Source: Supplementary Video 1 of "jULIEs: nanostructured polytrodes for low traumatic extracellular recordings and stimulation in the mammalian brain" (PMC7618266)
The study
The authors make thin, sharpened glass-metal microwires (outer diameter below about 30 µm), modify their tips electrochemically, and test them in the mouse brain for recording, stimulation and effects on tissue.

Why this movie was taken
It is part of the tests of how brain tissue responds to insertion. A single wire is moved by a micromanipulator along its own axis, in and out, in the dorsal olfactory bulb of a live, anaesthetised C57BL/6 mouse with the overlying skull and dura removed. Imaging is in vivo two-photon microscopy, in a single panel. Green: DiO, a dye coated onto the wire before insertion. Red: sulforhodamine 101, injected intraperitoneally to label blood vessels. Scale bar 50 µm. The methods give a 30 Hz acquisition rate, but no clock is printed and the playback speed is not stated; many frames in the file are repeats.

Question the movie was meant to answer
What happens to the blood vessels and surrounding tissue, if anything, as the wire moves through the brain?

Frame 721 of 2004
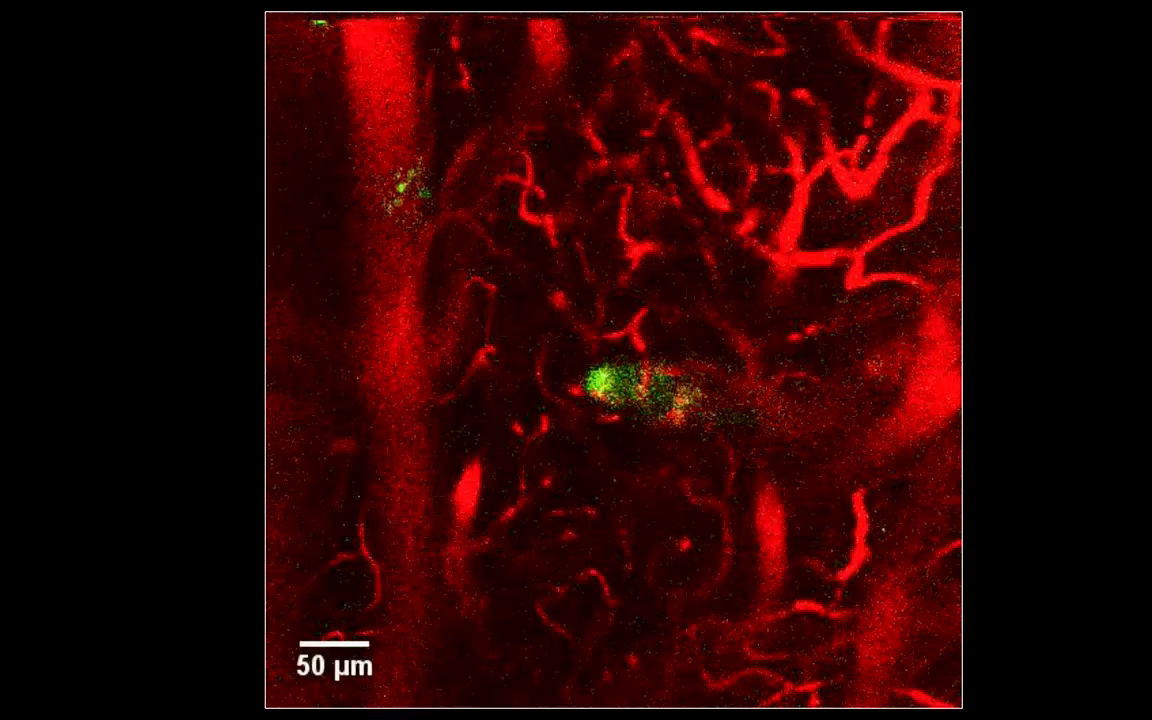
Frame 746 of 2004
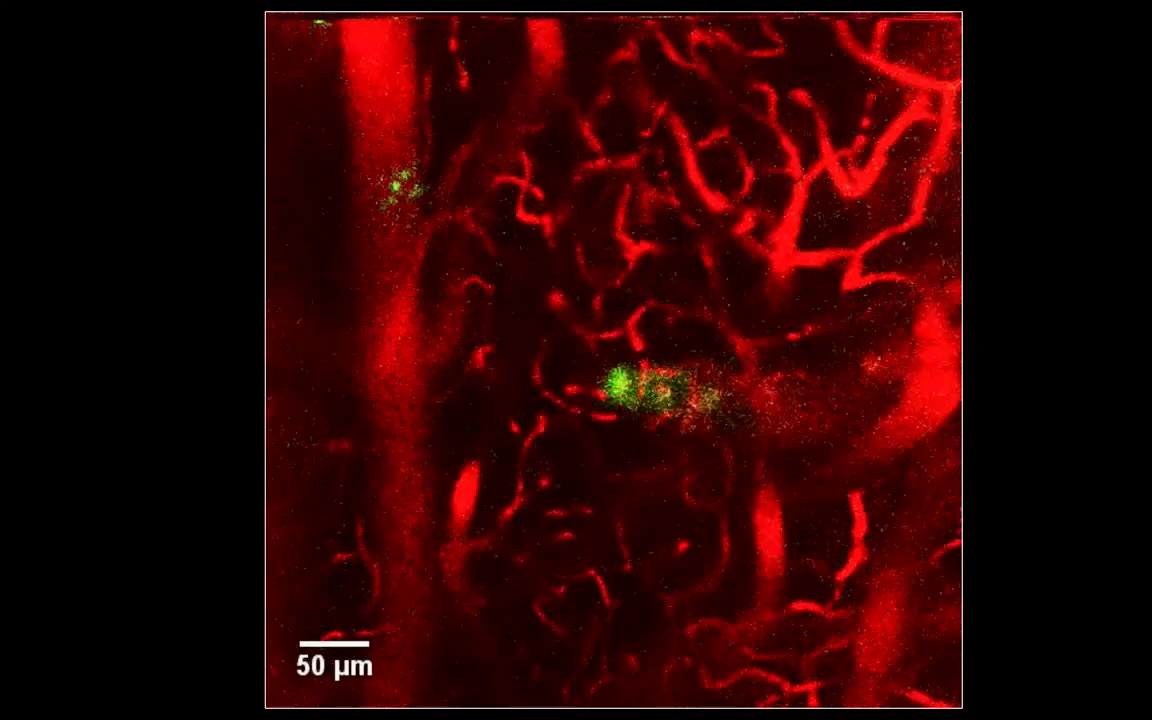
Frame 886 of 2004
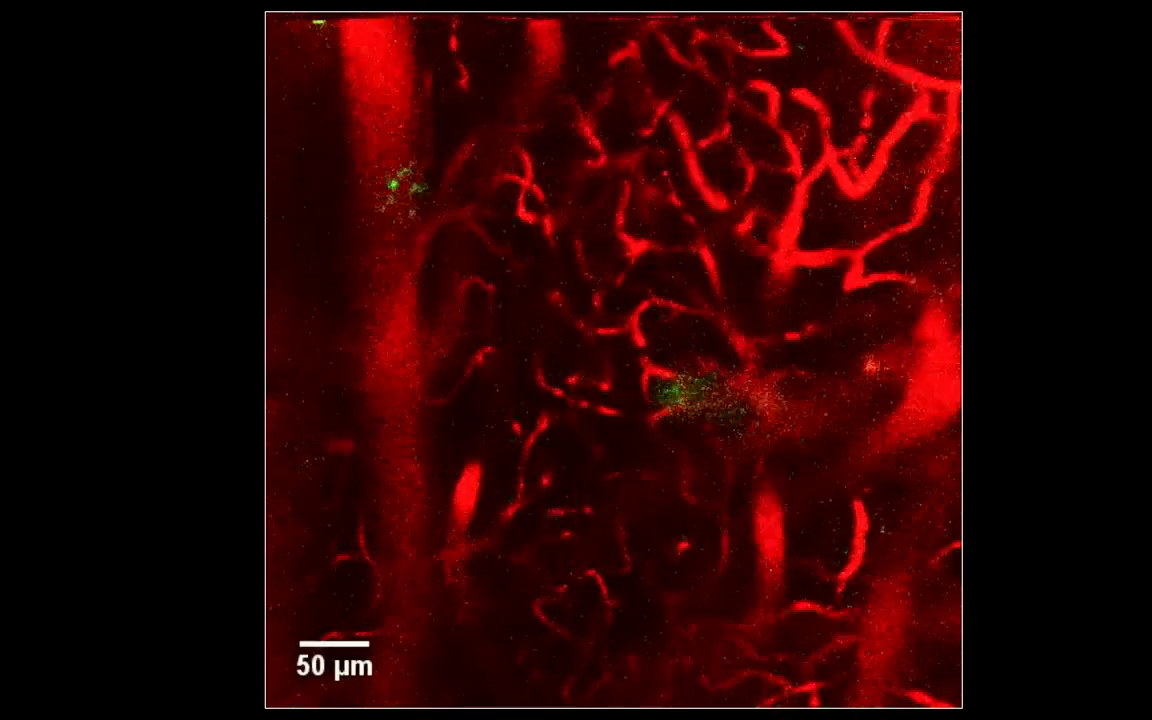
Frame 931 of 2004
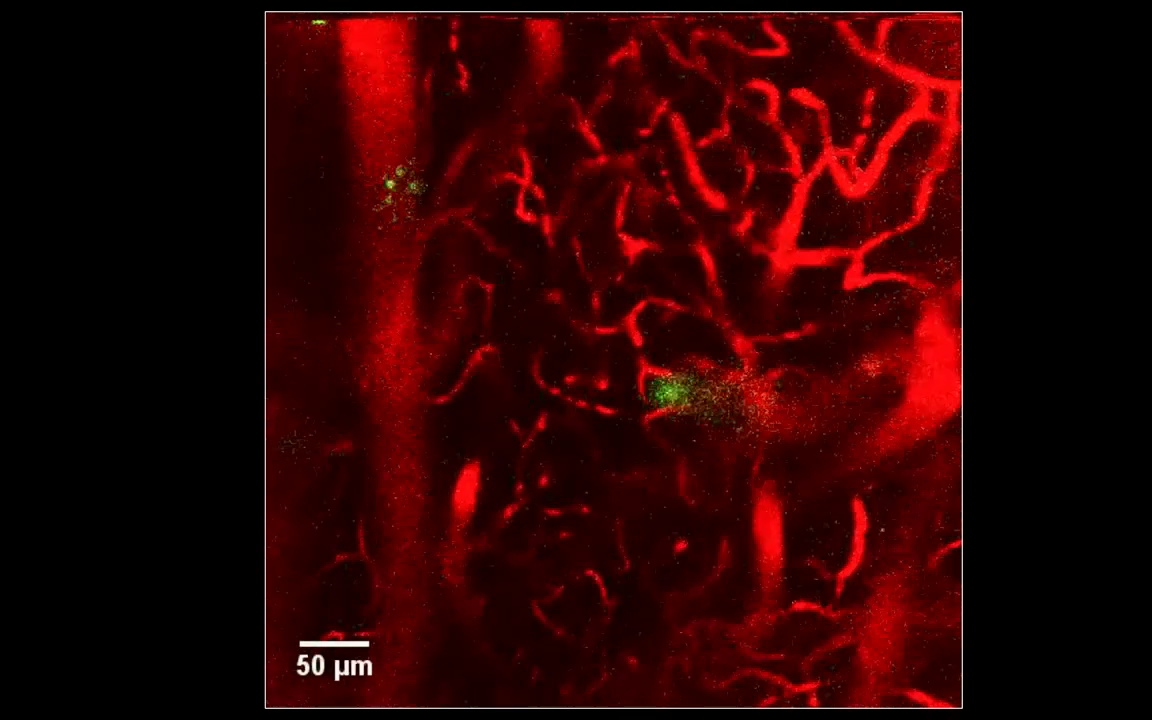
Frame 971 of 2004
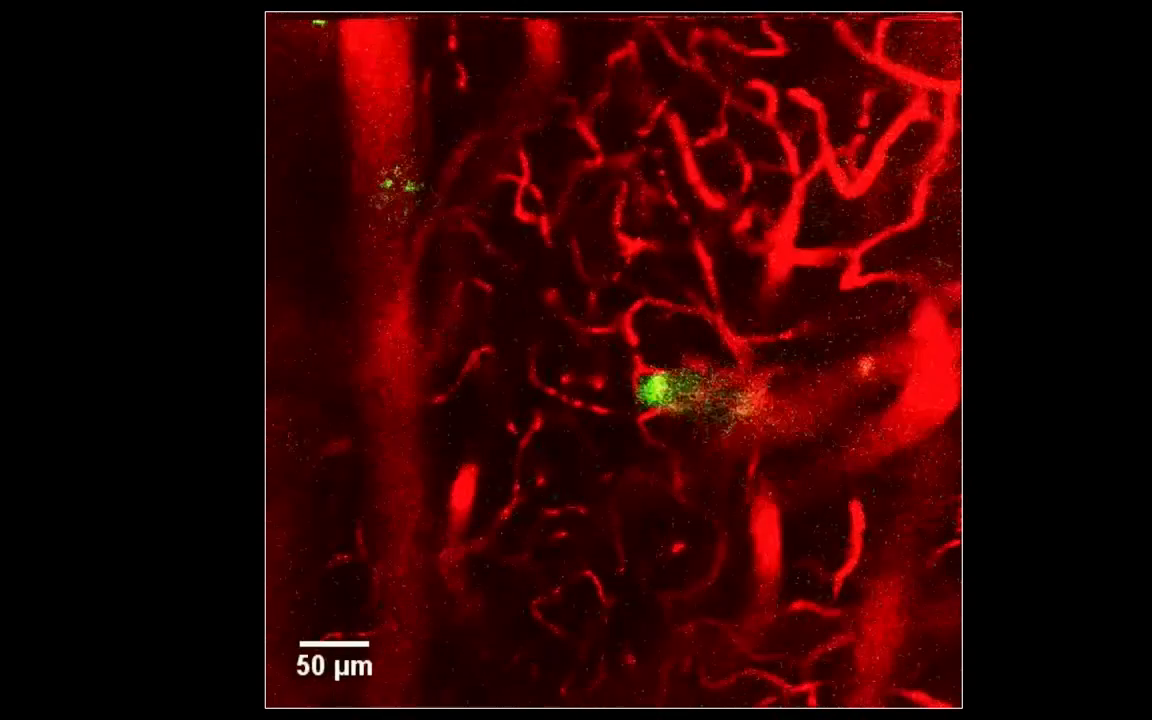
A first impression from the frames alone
The wire itself, not only the tissue, appears at a different depth on the two strokes. Seen: the DiO-marked end looks different at nearly the same in-plane position depending on stroke. On withdrawal it is bright and rounded at 686, but dim by 721 and 743. On insertion it is still very bright at 1086 and 1029, where it lies at about the same place as at 721 and 743. The hollow outline with its trailing mixed-signal mark looks alike at 629 and 1143, but by eye its end lies roughly 20 µm further in at 629. Inference: a rigid shaft sliding exactly along a fixed axis should meet a fixed focal plane in the same way on both strokes. Friction-dragged tissue alone therefore does not explain the difference. The thin wire may flex or ride slightly higher on withdrawal, the manipulator may have backlash, or the focus may have changed. The abrupt change at 877-881 lies between the two strokes and is a serious rival explanation. If the wire and tissue rise together, some of the 'vessel hysteresis' in the notes is bulk lift or flexing rather than shear at the glass surface.

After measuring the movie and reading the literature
Wire may ride slightly higher coming out
In one push-and-pull of a hair-thin electrode in one mouse brain, the end of the wire came into focus roughly 10-25 µm further along its path on the way out than on the way in, so the wire as well as the tissue probably sat slightly differently on the two strokes; why is untested.

What could not be tested comes first. There is one in-out cycle of one wire in one mouse: frames after 1153 replay the start. There is no z-stack, no manipulator log and no control in gel. And one added test went partly against the reading.

The reader noticed that the dye-marked wire end looks different at the same place on its way in and out. That is confirmed. With position read from marks on the wire itself, the tip is three times brighter on withdrawal when far in (132 vs 43), equal at one point, and dimmer when less far in (84 vs 152). Frames 629 and 1141 look alike with tips 24 µm apart. A crossover like this is a shift in where the wire meets the focus, or shading that differs along the path; bleaching or laser power would act one way everywhere.

To separate these I used measures that do not depend on brightness: how hollow the outline is, and how sharp the marks are. In 6 of 6 segments of the front part of the wire both move left on withdrawal, by medians of 20 and 15 px (11-15 µm). In 2 of 2 segments further back they do not, and sharpness goes the other way. There the wire is dimmer without being blurrier, which suggests shading. My brightness curves, which shift in 13 of 13 segments, therefore overstate the effect, and the smooth build-up after the turn is not independently supported. The marks also sit 1-3 µm sideways at 13 of 13 matched positions.

The reader's main rival, a refocus at 877-881, is unlikely: 1149 runs seamlessly into frame 1, so the recording most likely goes from 881 through the turn to 877, and that join lies at its ends. But the field does not quite match across the join (0.87 against 0.98 in two tiles), so slow drift in depth is a live rival.

Best reading, about 0.55: the front of the wire lay slightly shallower on withdrawal, perhaps 3-5 µm given an inferred tilt. Friction changing sign, bending, tissue carrying the wire, or sideways play in the manipulator could each do this; the cause is untested. Nearby tissue also moved outward after the turn.

The paper describes motion along the axis and no dragging of tissue, and Fig 3a is a single still (supplement). The nearest paper opened reports friction that can reverse the force on retraction of microwires in rat brain, without imaging the wire. What is left as new is a modest, single-cycle sign that the wire itself may not retrace its line. Matched z-stacks after inward and outward moves would decide.

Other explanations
1. Slow z drift of brain or objective over the cycle, about 20-25%. For it: across the seam 877/881, band-passed tile correlation falls to 0.87 (top, fourth tile; centre) against 0.98-0.99 in two controls, and the top fourth tile differs between strokes by a similar amount (0.90-0.95). Against: the turn is continuous and near-wire tiles differ much more between strokes (0.6-0.7).
2. Refocus or laser change at 877-881 (the reader's rival), about 5%: the seam lies at the ends of the recording, not between insertion and withdrawal; tip brightness is continuous there (49 -> 45).
3. Shading or haze from tissue between objective and wire, about 15% as the whole cause and likely a contributor. For it: on the rear shaft the marks are dimmer but not blurrier on withdrawal, and insertion has extra stationary peaks near 640 and 725. Against: it cannot shift outline shape and sharpness of the front 6 segments, and tissue moves right while the bright zone moves left.
4. Axial backlash, <3%: position is read from marks on the wire. Off-axis play in the manipulator is not separable from flexing and is included in the claim.
5. Bleaching or dye loss, <2%: brightness is higher at some positions and lower at others on the same stroke.
6. Position mismatch: synthetic null <0.5 px (which takes p as known), but real matches are off by 5-8 px near p -190 to -220, so the size is uncertain by that much.

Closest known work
Nearest: PMC8323825 (opened by keyword), microwires in rat brain: force might become negative on retraction because of friction. Same: friction reverses sign on a thin wire in live brain. Differs: force only, wire path not imaged.
PMC7011942 (opened): OCT angiography of stepwise insertion, lateral tissue displacement up to about 35 µm, axial not measured; tissue rather than probe, no withdrawal comparison in the passages found.
PMC13582109 (opened): agar phantom; axial force through insertion, reversal and withdrawal, and deviation of a later electrode (mean up to 0.053 mm); not the probe's own path on the two strokes.
PMC13161163 (opened): microwire buckling and lateral deflection on insertion in a phantom.
Left as new: an image-based sign, in live brain, that the wire itself may not retrace its line. Eight searches, PMC only.

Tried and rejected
Cumulative tracking drifted 29 px over the cycle; replaced by cross-stroke matching. One registration crashed. Unfiltered tile correlation was dominated by smooth brightness and redone band-passed; the lower-left tile holds the scale bar and is ignored. The envelope fit is invalid with only the tip in view and hits its bounds. Withdrawn after the added test: the statement that the offset is 20-25 µm along the whole wire, and that it demonstrably builds up over 17 µm after the turn; both rested on brightness, and the rear segments do not support them. Also withdrawn: 'steady throughout insertion' (swings of 604-654 px near the tip). Bulk focus change is no longer called rejected, because the seam shows a field mismatch. Second half of the file rejected as a repeat.

